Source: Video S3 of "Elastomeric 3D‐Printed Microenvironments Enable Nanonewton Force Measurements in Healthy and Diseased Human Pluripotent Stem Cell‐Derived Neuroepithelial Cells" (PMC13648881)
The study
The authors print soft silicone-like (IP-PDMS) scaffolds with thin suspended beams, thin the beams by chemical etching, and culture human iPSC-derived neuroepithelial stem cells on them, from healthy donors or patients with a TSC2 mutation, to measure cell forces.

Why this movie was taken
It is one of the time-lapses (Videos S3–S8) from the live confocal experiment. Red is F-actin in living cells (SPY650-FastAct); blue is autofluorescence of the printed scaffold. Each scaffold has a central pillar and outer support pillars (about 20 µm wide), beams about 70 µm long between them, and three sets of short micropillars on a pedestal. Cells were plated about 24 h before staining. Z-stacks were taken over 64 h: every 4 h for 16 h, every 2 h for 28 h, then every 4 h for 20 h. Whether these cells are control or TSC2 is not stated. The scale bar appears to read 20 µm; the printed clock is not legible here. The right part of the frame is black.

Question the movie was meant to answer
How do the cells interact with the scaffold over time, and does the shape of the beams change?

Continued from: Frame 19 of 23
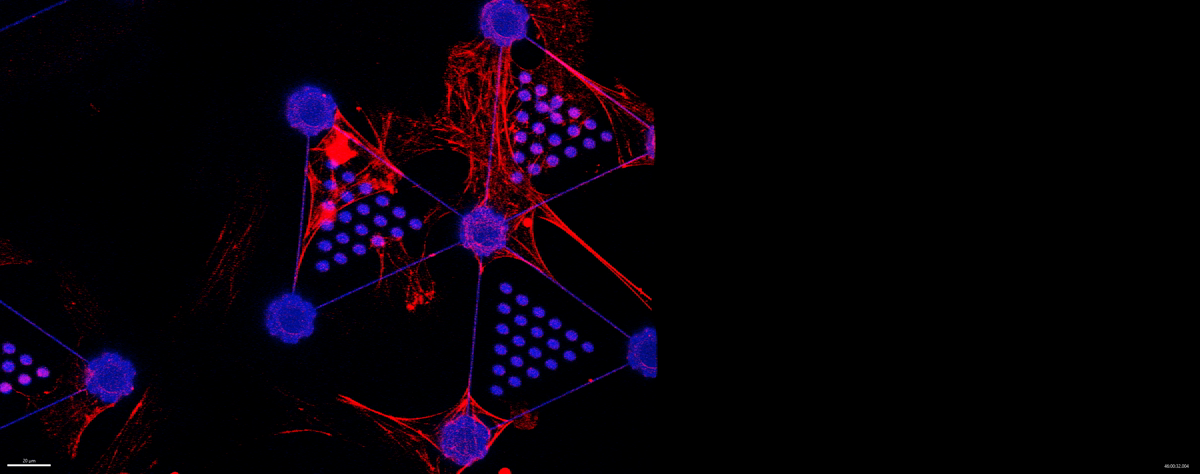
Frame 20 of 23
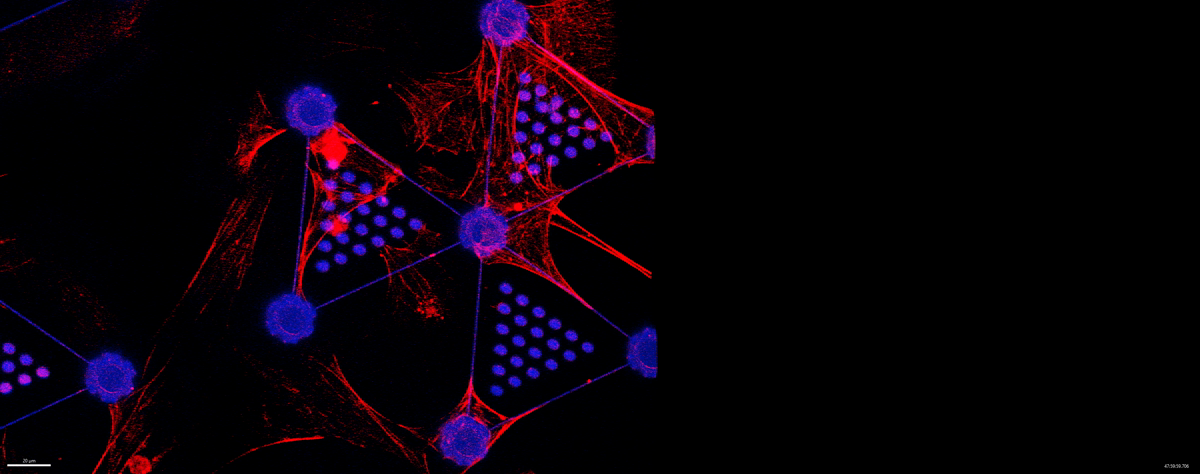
The upper cells pull back from their neighbours and brace again inside their triangle, reversing much of the last two hours' outward move. Outside the left beam, the sheet loses its continuity toward the central pillar and ends in inward-curved margins, so its spiky link toward the suspended group has opened. Long F-actin bundles now run between the left beam and the micropillars, and thicker cables line the outer beam, probably as actomyosin tightens across renewed adhesions. The outer beam stays straight, with similar amounts of actin on each side. The left beam now bows outward by about 0.6 µm, the opposite of its earlier bend, so the fibres outside it win this tug even as the cells brace inside.

At the central pillar, separate cables and fans become a fuller sheet between two beams, with one smooth, curved free edge, suggesting that tension is now shared across a broader hold. The lower of those beams bends about 0.6 µm toward this sheet. The suspended sheet keeps its long left foothold, with that beam still about 0.6 µm inward, but thins its bundles on the right beam.

Outside that left beam, a hooked bundle appears beside the outer pillar, and long aligned fibres extend toward the left scaffold, probably from an elongating cell or several in line. At the lower pillar, cells drop their longest side cable yet hold the pillar and its beams.

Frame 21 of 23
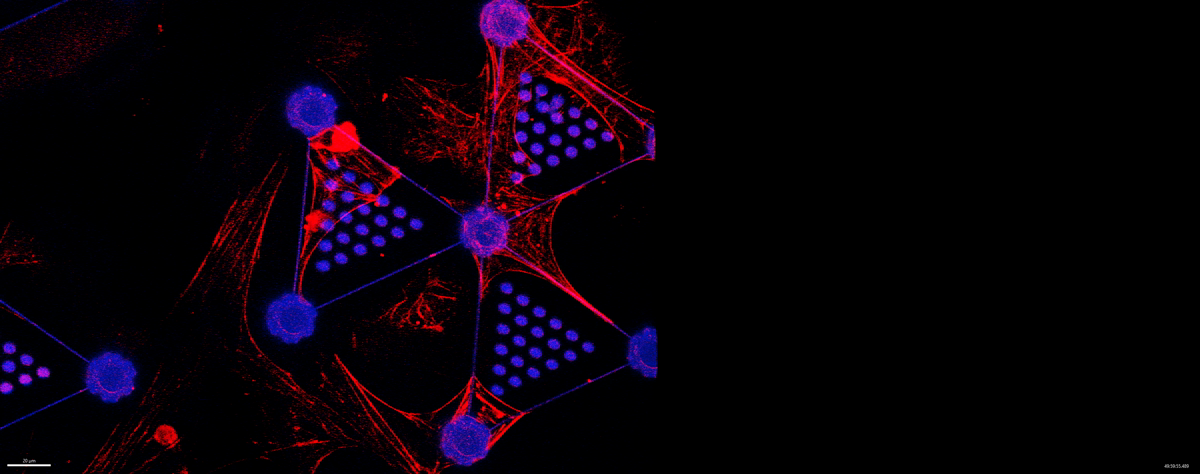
The suspended sheet divides its load between more distinct anchors. Its lower margin was a heavy cable running to the bright body among the micropillars. It is now a thin, smooth arc from a micropillar to the lower pillar, while a short, thick bundle ties that micropillar to the right beam. The margin's sharp turn there suggests an adhesion holding it against actomyosin tension. The second bright body has moved to the left beam, and the main core now bulges across the right beam as a compact mass, tethered by a strand to the left beam beside the outer pillar. It may be a cell rounding up or climbing over, but neither can be confirmed. The left beam stays bowed inward by about 0.6 µm and the right by about 0.3 µm, so the rearranged sheet still pulls both, gently.

At the central pillar, the long outward cables are gone, leaving a curved sheet between two beams, with new actin starting down a third. Cells at the lower pillar regain a broad side arc, reversing their recent loss, and the small web in the corner between that pillar's two beams begins to draw them together, each by about 0.6–0.7 µm. Near the left scaffold, the hooked bundle disappears while the elongated cells keep their long, aligned fibres.

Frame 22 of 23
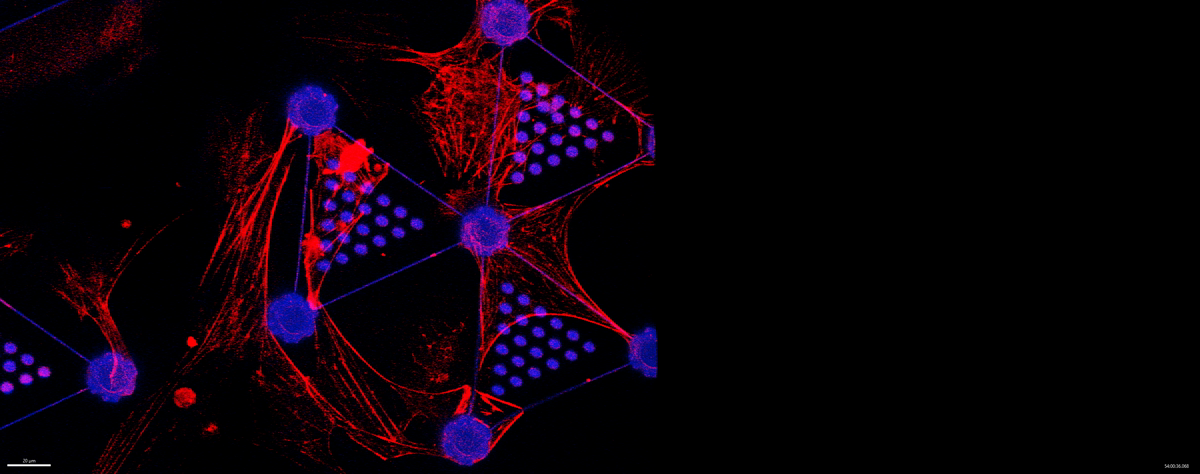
The cells at the lower pillar make the clearest pull on the scaffold in this corner. Over about four hours, their small web between the two beams tightens around short, thick bundles and draws both beams toward each other: the lower beam kinks inward by about 1.6 µm where the web's corner grips it, and the other bows inward by about 1.4 µm, helped by an actin sheet advancing from the central pillar. A taut web in a corner is well placed to bend beams, because its pull on each runs sideways with little actin opposing it.

The elongated cells outside the suspended sheet make the largest gain in F-actin. Their loose, aligned fibres become a thick, bowed cable from the outer pillar past the lower one, with further arcs toward the bottom pillar. This suggests actomyosin tension held mainly by rigid pillars rather than beams.

The upper cells again leave their outer beam, which was already straight, and build a dense meshwork outside the left beam, with fibres still passing among the micropillars; that beam loses its outward bow. At the central pillar, the sheet advances into the triangle below, led by a smooth arc reaching the right-hand pillar, while the beam above it bends about 0.8 µm toward the sheet in the neighbouring gap.

The suspended sheet loses its thick bundle to the right beam, while its bright core becomes knobbly beside small round bodies. That could be cortical blebbing, from strong contraction or early death, rather than simple rounding. On the left scaffold, a new fan grips the pillar.

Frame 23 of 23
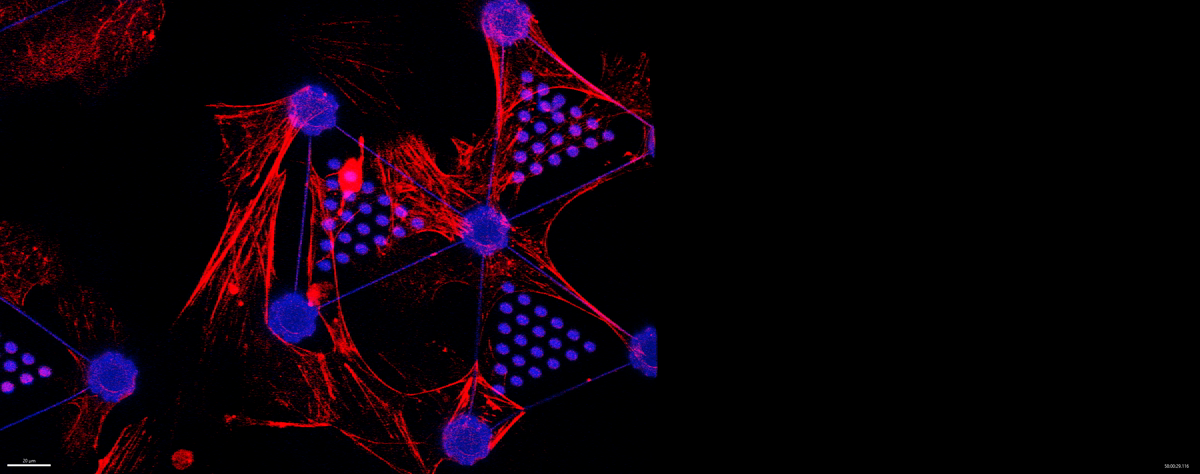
The cells end the movie still trading anchors, and the central pillar becomes a new hub. A dense F-actin fan now spreads from it across the right beam and among the suspended sheet's micropillars, where actin was sparse. Because the upper meshwork outside that beam has largely gone, the same cells probably swung over, though the suspended group could have contributed. The upper cells regain thick bundles along both the left and outer beams of their triangle and draw both inward again, by about 1 and 0.9 µm. In the triangle below, the smooth arc thins and retreats toward the central pillar.

The elongated cells exchange their bowed, pillar-to-pillar cable for bundles fanning outward from the outer pillar, probably toward floor adhesions. The knobbly core is now a smooth, compact body with two thin processes, which weakens the blebbing interpretation; it may be a rounded cell held by retraction fibres.

The corner web at the lower pillar keeps its hold over four hours: the lower beam is still kinked inward by about 1.9 µm and its neighbour by about 0.9 µm, so some tension outlasts the turnover around it. The beam crossed by the new fan bends only about 0.4 µm despite its dense actin, which lies on both sides. Across the movie, beams bent by up to about 2 µm where the pull was one-sided, and sprang back on release; dense but balanced or pillar-borne actin bent them little.

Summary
Neuroepithelial stem cells grip a scaffold through actin-rich protrusions, presumably ending in integrin adhesions, and tension the spans between them, probably with actomyosin. Times follow the movie's clock (0–58 h). At 0 h the cells showed only loose F-actin patches and strands. By 12 h they had anchored at one outer pillar, and by 22 h they had built a suspended network held at that pillar and two beams, one of which was bent from about 20 h. From 20 to 50 h, sampled every two hours, they repeatedly gained and lost footholds. A sheet advanced, retreated and re-anchored at 28–32 h, a hold on the right-hand pillar seen at 38 h was gone by 40 h, and the upper cells filled then largely left their triangle (42–46 h). From 50 to 58 h, broader sheets and long arcs linked several pillars, a corner web bent two beams, and the central pillar became a hub. F-actin coverage grew overall, though dye loading and changes in image brightness contribute. Attachment never became static, and beams bent and recovered with it.

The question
The movie answers both parts. Cells grip pillars and beams, span the gaps and exchange anchors (frames 4, 7, 11, 16, 19, 23). Beam shape also changes: beams bow toward the cells by roughly 0.5–2 µm over spans of about 70 µm, against about 0.1–0.2 µm of error on a beam that stayed straight. The suspended sheet's left beam bows in by about 1 µm at 20–26 h, relaxes at 30 h, reaches about 1.6 µm at 38–40 h and relaxes again by 44 h. The upper triangle's outer beam bows by about 2 µm at 42–44 h and is straight at 46 h. The lower triangle's bottom beam bends about 0.9 µm at 38 h, recovers by 40 h, and kinks by 1.6–1.9 µm at 54–58 h. Recovery shows that the bending is largely elastic and reports live pulling. Without stiffness values these displacements are not forces, and vertical bending could be missed.

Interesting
First, beam bending follows the one-sidedness of the grip better than the amount of actin. The outer beam bent most when actin lay only on its inner side (frame 17) and was straight when similar actin lay on both sides (frame 20). I am confident of the bending and recoil, less so of this cause: the beam stayed bent in frame 18 after most actin left, perhaps held by fine fibres. Paxillin imaged every few minutes with 3D beam tracking, before and after blebbistatin, would test it.

Second, smooth concave F-actin arcs recur, including a long one reaching the bottom pillar in frame 23. In other adherent cells such arcs balance line tension in the edge against tension in the cortex [PMC8391736]. Beams bending toward some of these sheets support tension here, but whether an arc belongs to one cell or several is unknown. Membrane and N-cadherin labels, and cutting an arc while watching its beam, would decide.

Third, compact actin-rich bodies recur within the suspended sheet (frames 11, 19, 23). They could be rounded, dividing or dying cells, and I cannot tell whether they are the same cell. Nuclear and caspase reporters with faster imaging would decide.

